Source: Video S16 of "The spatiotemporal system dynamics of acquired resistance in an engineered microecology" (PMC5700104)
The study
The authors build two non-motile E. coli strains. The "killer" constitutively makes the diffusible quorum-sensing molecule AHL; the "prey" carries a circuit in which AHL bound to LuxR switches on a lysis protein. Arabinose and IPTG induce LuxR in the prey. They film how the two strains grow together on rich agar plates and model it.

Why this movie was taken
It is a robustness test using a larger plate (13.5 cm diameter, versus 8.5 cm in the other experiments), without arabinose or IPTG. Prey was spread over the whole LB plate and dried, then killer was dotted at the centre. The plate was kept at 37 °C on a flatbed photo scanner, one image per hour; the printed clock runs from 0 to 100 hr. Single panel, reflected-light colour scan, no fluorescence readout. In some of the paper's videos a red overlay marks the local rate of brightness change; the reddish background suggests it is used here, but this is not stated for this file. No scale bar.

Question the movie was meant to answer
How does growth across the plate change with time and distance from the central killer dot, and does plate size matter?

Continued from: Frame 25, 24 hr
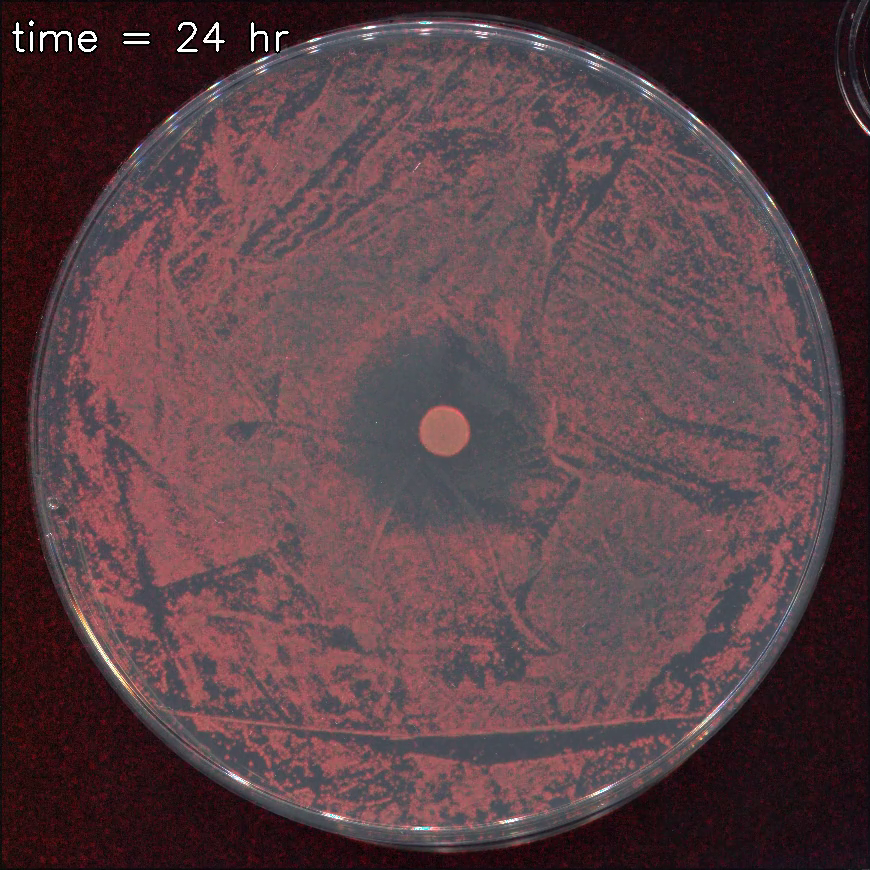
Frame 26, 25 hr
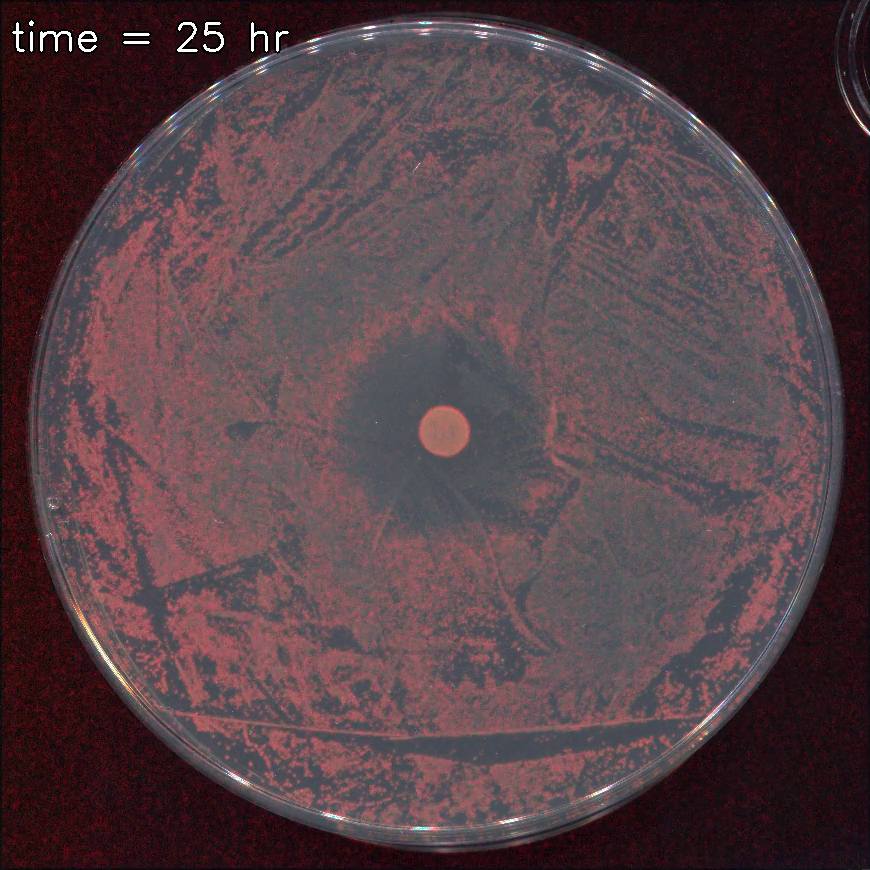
The prey lawn keeps shutting down, and a collar of prey bordering the killer's stalled zone now outlasts the lawn behind it. Over this hour the even sheets midway to the rim lose much of their remaining signal, while a band a few millimetres wide stays active along several sides of the zone. The zone's border barely moves.

This strengthens the 24 hr hint. Because the collar spans differently seeded ground, thin seeding alone is a weaker explanation. Collar cells behave like those along gap borders, which also stay active, so they probably draw on nutrients left in the thinly populated agar beside them. If so, prey in the zone stopped before the food ran out, and the earlier emphasis on nutrient drawdown by the killer looks too strong. Inhibition or lysis through leaky AHL-LuxR becomes more plausible, though cell death is still not shown.

Scattered prey near the rim stays active, and the killer keeps its width and thin active edge.

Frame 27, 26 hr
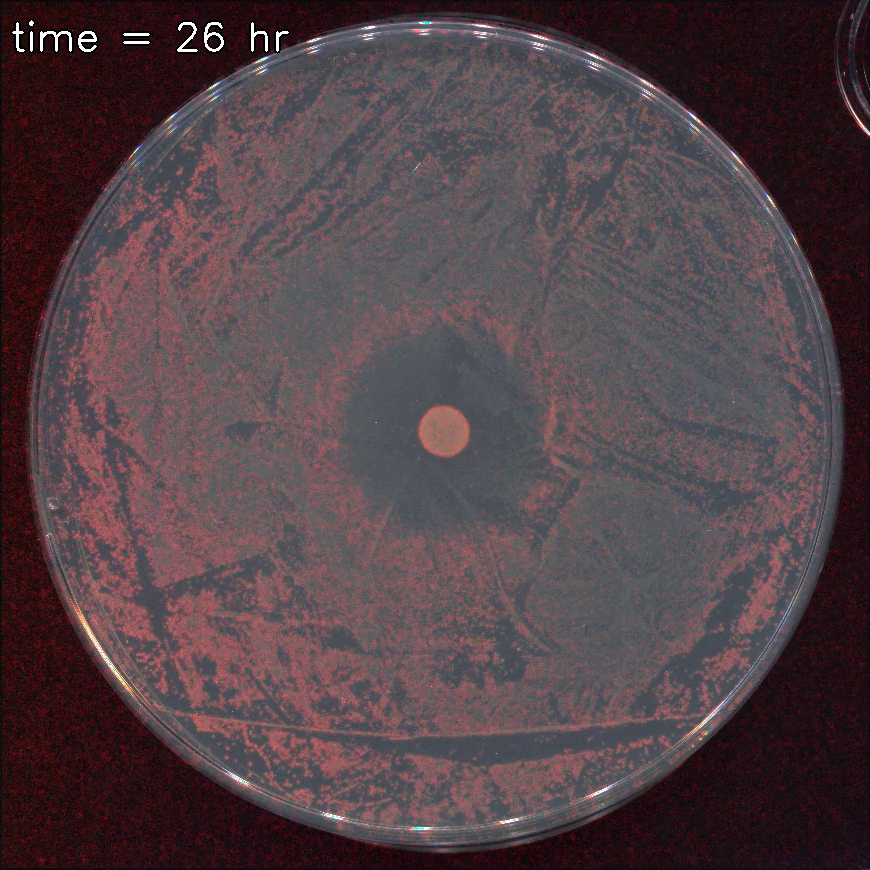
The prey lawn is moving into stationary phase, with cells that have close neighbours stopping before those beside open agar. In this hour the well-seeded sector midway between the killer and the rim loses much of its growth signal, and the collar around the killer's stalled zone stands out more clearly, though it too is thinning. Prey along gap borders and near the rim stays more active. This fits local nutrient supply setting when each patch stops.

The newly stalled lawn is visibly paler than the stalled zone, so it probably holds more cell mass. Prey near the killer therefore seems to have ended at a lower yield, whether by early arrest, lysis, or nutrients lost to the killer before the lawn grew; the surviving collar still argues against nutrient loss alone.

The zone's border does not visibly move. AHL may still be spreading, but prey entering stationary phase may respond to it weakly. The killer keeps its width and active rim.

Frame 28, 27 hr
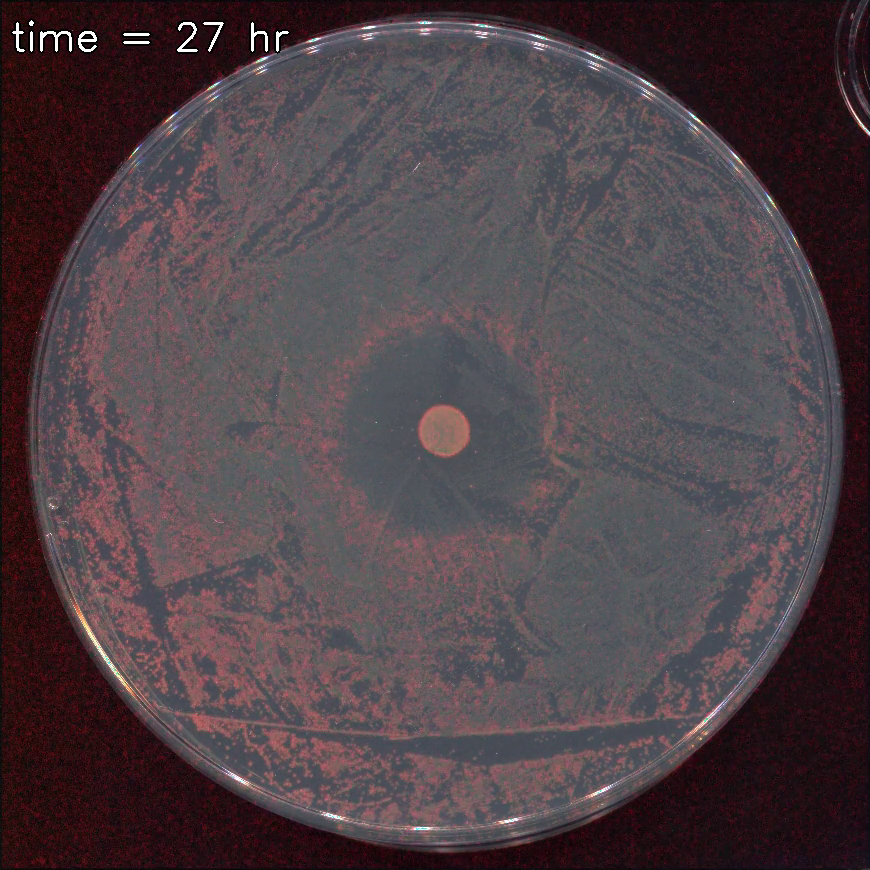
The prey lawn is moving further into stationary phase, and growth is retreating to cells beside thinly populated agar. The well-seeded sector between the killer and the near rim, still speckled at 26 hr, loses much of its remaining signal this hour. The collar around the stalled zone thins but stands out more clearly from the lawn behind it. Prey along gap borders and the scattered colonies near the rim remain active.

The zone's border holds its position, about 1.3 cm beyond the killer's edge. Prey just outside it still brightens about three times as fast as prey two or three millimetres inside. Small nutrients should diffuse several millimetres in ten hours, which would blur so sharp a food boundary. Zone cells are therefore probably arrested rather than simply starved. Their brightness has levelled off at about half the lawn's gain and has not fallen since growth stopped, so a mass loss of cells is not seen; AHL acting through leaky LuxR is a plausible brake, still unproven.

The killer colony's interior adds mass more slowly, leaving its thin rim as the most active part. The colony is now about 8.4 mm across, so its edge cells are pushing outward slowly.

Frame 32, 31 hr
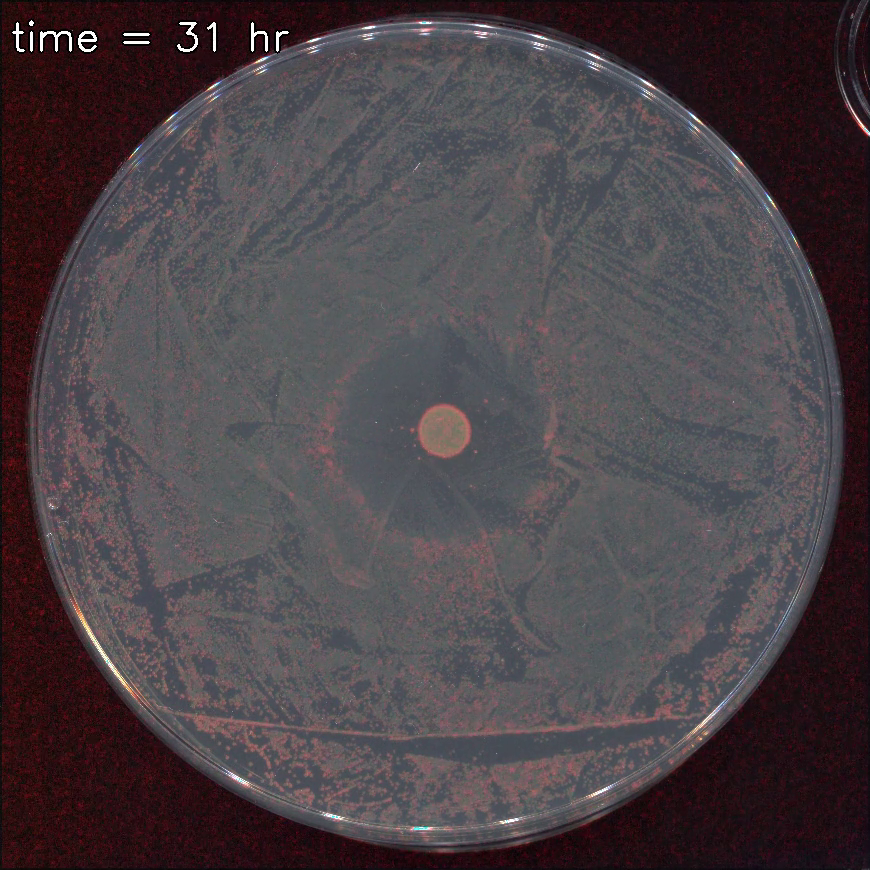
The prey is now approaching stationary phase even near the rim, where scattered colonies had been the last active group. Their growth signal drops most between 27 and 29 hr and then declines more slowly, as expected when colonies use up the nutrients around them. Prey beside the long gap near the rim holds out longest, along with a thinned, broken collar around the stalled zone, whose border moves by a millimetre at most.

In the last hour or two the lawn just behind that collar starts to lose brightness on some sides, the first dimming of prey on this plate. It may mean cells are lysing or shrinking as they starve; the scan cannot tell.

Inside the zone, a few small, discrete colonies now stand out close to the killer, where only faint specks showed at 27 hr. They still gain signal, so the agar there can support some growth. This further weakens starvation as the reason prey stopped in the zone. They could be prey mutants that escaped the AHL-LuxR lysis circuit, or killer cells splashed from the central droplet; the scan cannot tell which.

The killer's interior keeps slowing while its thin rim stays active, and the colony has spread to about 8.6 mm.

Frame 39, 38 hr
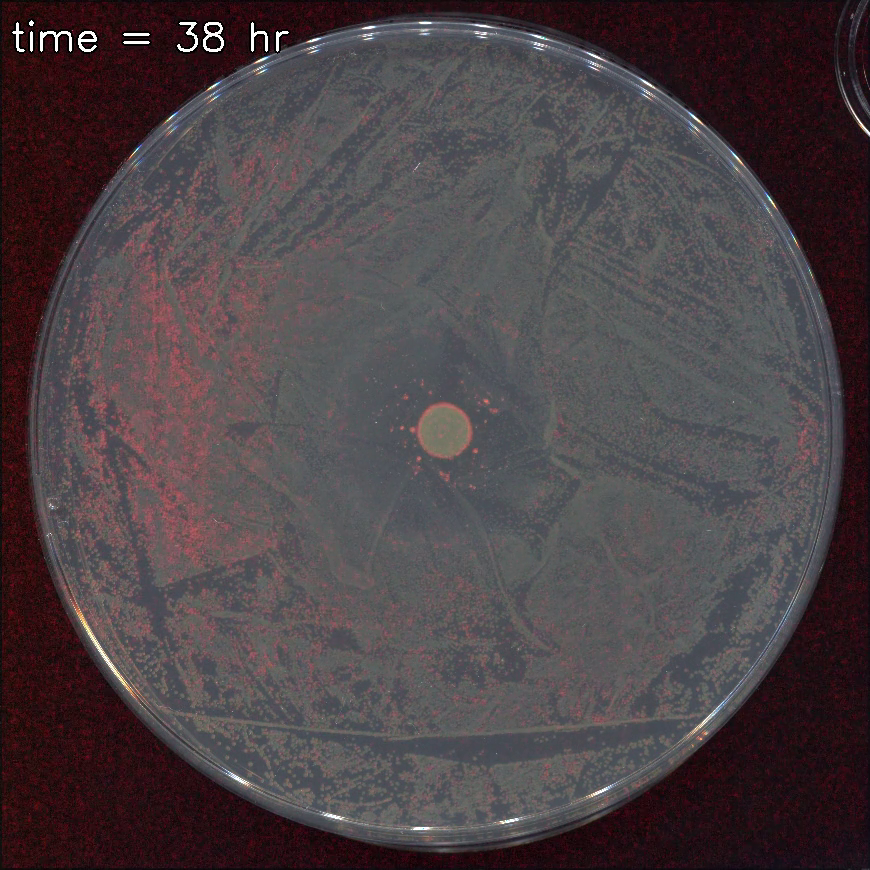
The prey lawn now dims, first around the killer and then across one side, while small colonies multiply inside the stalled zone. The overlay responds to change in either direction, so its fresh activity in the lawn is not new growth. The collar at the zone's edge and the prey just behind it, roughly 13-20 mm beyond the killer, lose brightness mostly between 31 and 34 hr, making an almost complete ring. From about 35 hr the broad sheet between the killer and one side of the rim follows, and by 38 hr it has lost about 15% of the brightness it gained while growing.

Partial lysis is one explanation. AHL could plausibly have diffused as far as the ring by now, but the dimming side lies several centimetres out, where little should have arrived, and on a plate of prey spread alone in this study a patch of lawn also dims and spreads, though later (Video S5). Starving cells that shrink or die, or a change in lawn texture, could produce it without the killer.

The stalled zone does not dim. Colonies there increase several-fold, nearly all still within about 7 mm of the killer. Splashed killer cells should have appeared much earlier, so prey that escaped the circuit seems likelier, though unproven. The killer has spread to about 8.9 mm.

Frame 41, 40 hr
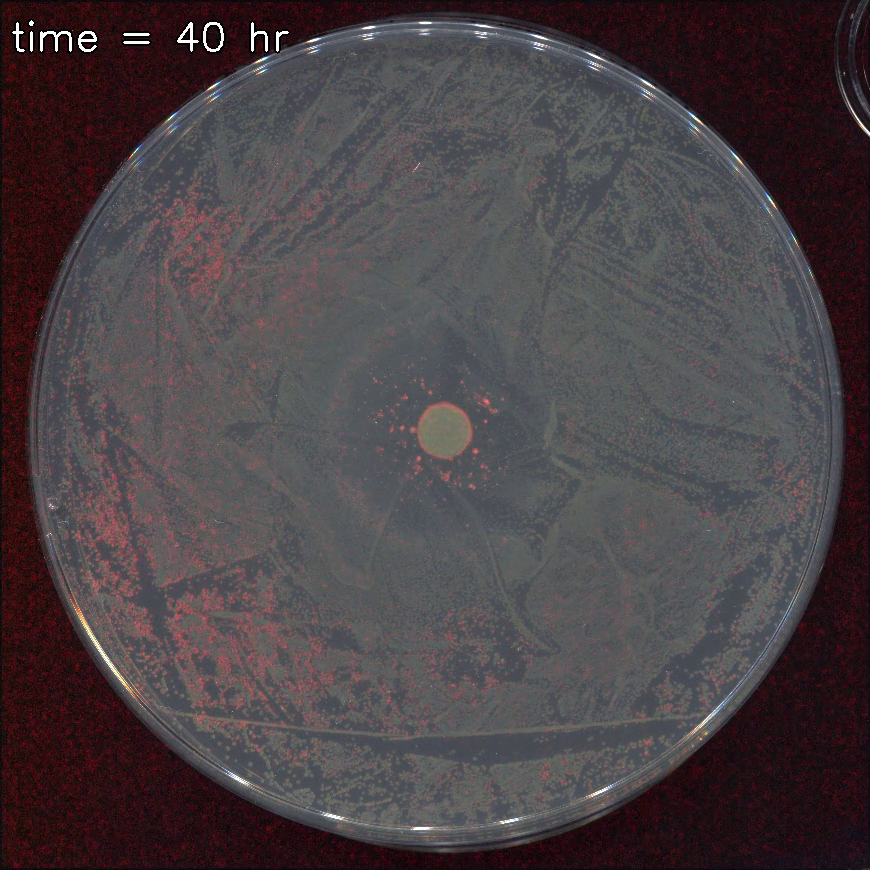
The prey lawn's dimming spreads to more of the plate as the side that dimmed first begins to level off. The sheet that changed fastest at 38 hr loses most of its overlay signal, and by 40 hr the strongest change sits in sparser prey toward the rim and in a patch farther along the same side. Almost all of this is brightness being lost. The rest of the lawn is fading too, too gently for the overlay to show it.

Dense prey going before sparse prey would fit cells that had starved longest deteriorating first, by lysis or by shrinking. The loss is partial, since the lawn remains clearly paler than bare agar, so this is not mass clearance. Its lopsided timing, far from the killer, argues against an AHL front as the only cause; uneven moisture or temperature may contribute.

Inside the stalled zone the opposite happens: prey-side colonies increase by about 40% in two hours, and new ones begin to appear farther from the killer as well as beside it. Their gain fits escaped prey growing on food the stalled prey left unused, perhaps with material released by dying cells. The killer widens only very slightly.

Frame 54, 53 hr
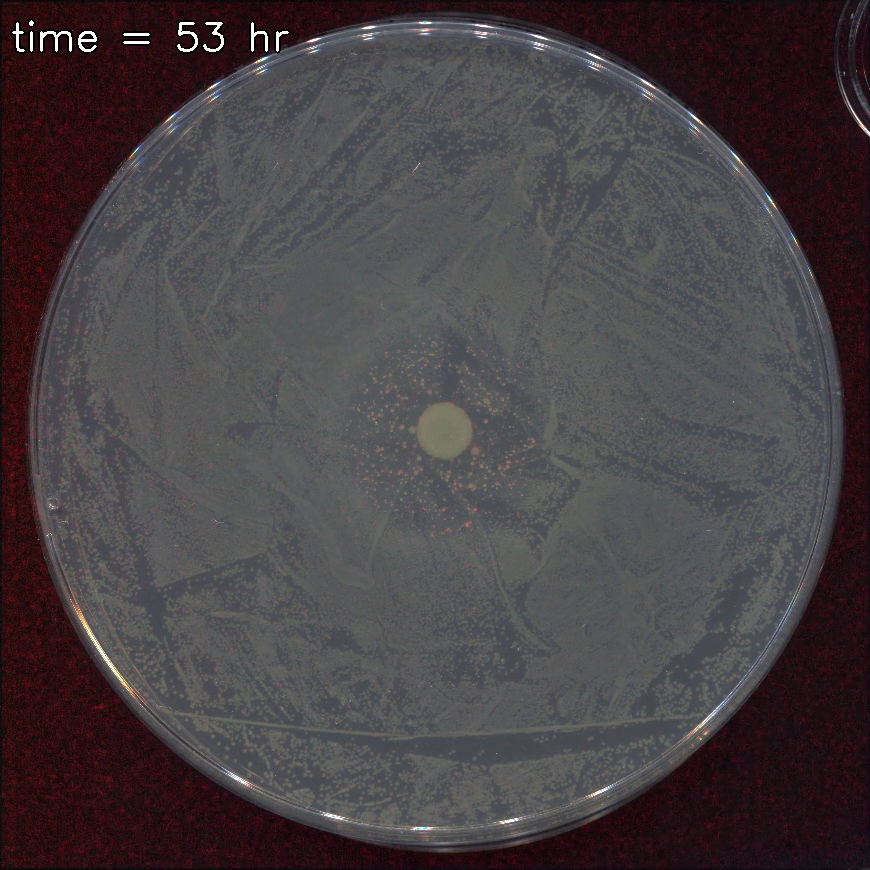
The zone's colonies surge while the lawn finishes dimming, so the two parts of the prey population move in opposite directions. The far sectors of the lawn keep losing brightness until about 48 hr, ending roughly a sixth to a fifth below what they had gained. Meanwhile detectable colonies in the zone more than double, brightening fastest around 42-45 hr, including a dense patch on the side opposite the first ones, then slowing from 46 hr. They spread in order: ground beside the killer was mostly occupied by about 43 hr, whereas colonies near the border keep appearing until about 50 hr. At 53 hr the zone is studded with separate colonies, so the killer suppressed prey there without leaving the ground permanently empty.

On another plate of this study, induced prey with neither killer nor added AHL forms a thin lawn that stalls, and discrete colonies then rise from it (Video S3), so prey can do this alone. Escape mutants would form discrete colonies. Many sites rising within a few hours could also reflect a shared trigger, such as waning AHL inhibition or nutrients released by the dimming lawn, letting ordinary survivors resume.

The killer's rim loses most of its signal as its spread slows, reaching about 9.1 mm.

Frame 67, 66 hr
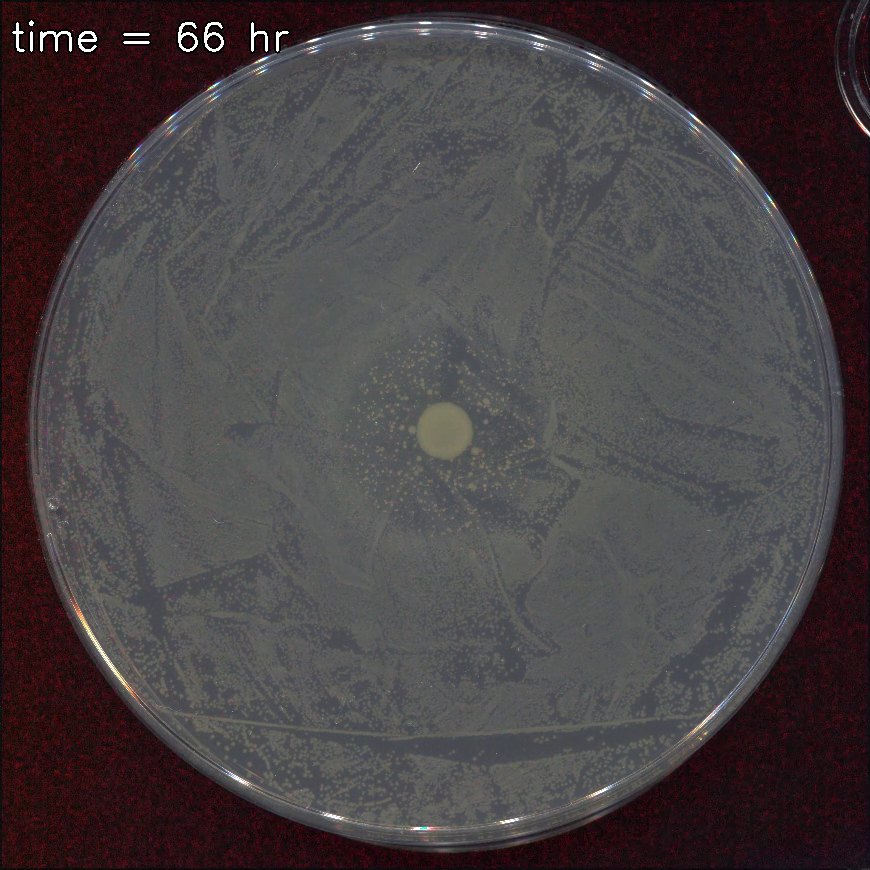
The colonies inside the killer's zone, the last group still growing, now stop, and the whole plate settles into stationary phase. Their residual signal at 53 hr fades over the next few hours and is nearly gone by about 60 hr; almost no new colonies appear, and those present expand only slightly and remain as pale, discrete spots. They therefore stopped gaining mass without visibly lysing. Open agar still separates them, so they were not stopped by contact; they probably used up nutrients that diffuse between neighbours, or were limited by waste.

The killer finishes spreading at about 9.3 mm, and its rim is now quiet.

The ground between the colonies in the zone stays darker than the lawn. AHL has presumably kept spreading, but the lawn outside loses no more brightness; it even recovers slightly on some sides. Stationary prey with only leaky LuxR probably makes too little lysis protein to respond, so the early growth period seems to have fixed the zone's reach, well short of the rim.

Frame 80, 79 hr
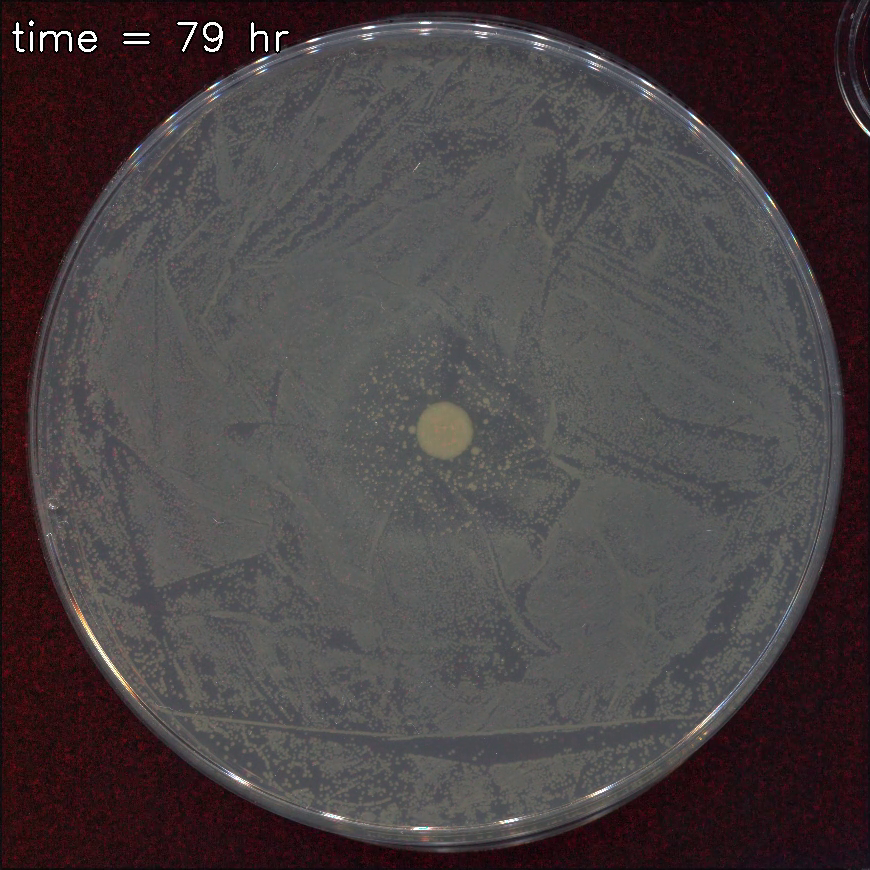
Both populations stay in stationary phase, and the clearest change over these 13 hours is in the killer colony. Its interior brightens slowly, mostly from about 72 hr onward, without any widening. Killer cells may be slowly adding mass by recycling material from dead neighbours, but an ageing or drying colony could also reflect more light. The lawn brightens a little as well, which favours such a general change and makes this weak evidence of renewed growth. Faint specks in the lawn toward one side of the rim are barely above noise, with about as many spots darkening as brightening.

The small colonies around the killer hardly enlarge and do not merge, and open agar and sharp gaps persist, so the plate's nutrients are probably largely spent.

The zone's outline also holds. By now AHL could have diffused about 2 cm from the killer, past the border, yet prey there shows no further loss. Besides prey being unresponsive, *E. coli* drives LB alkaline, to about pH 8.5 in other work [PMC7693008], and alkaline conditions probably shorten AHL's life; such decay could limit its reach here, though the scan does not measure pH or AHL.

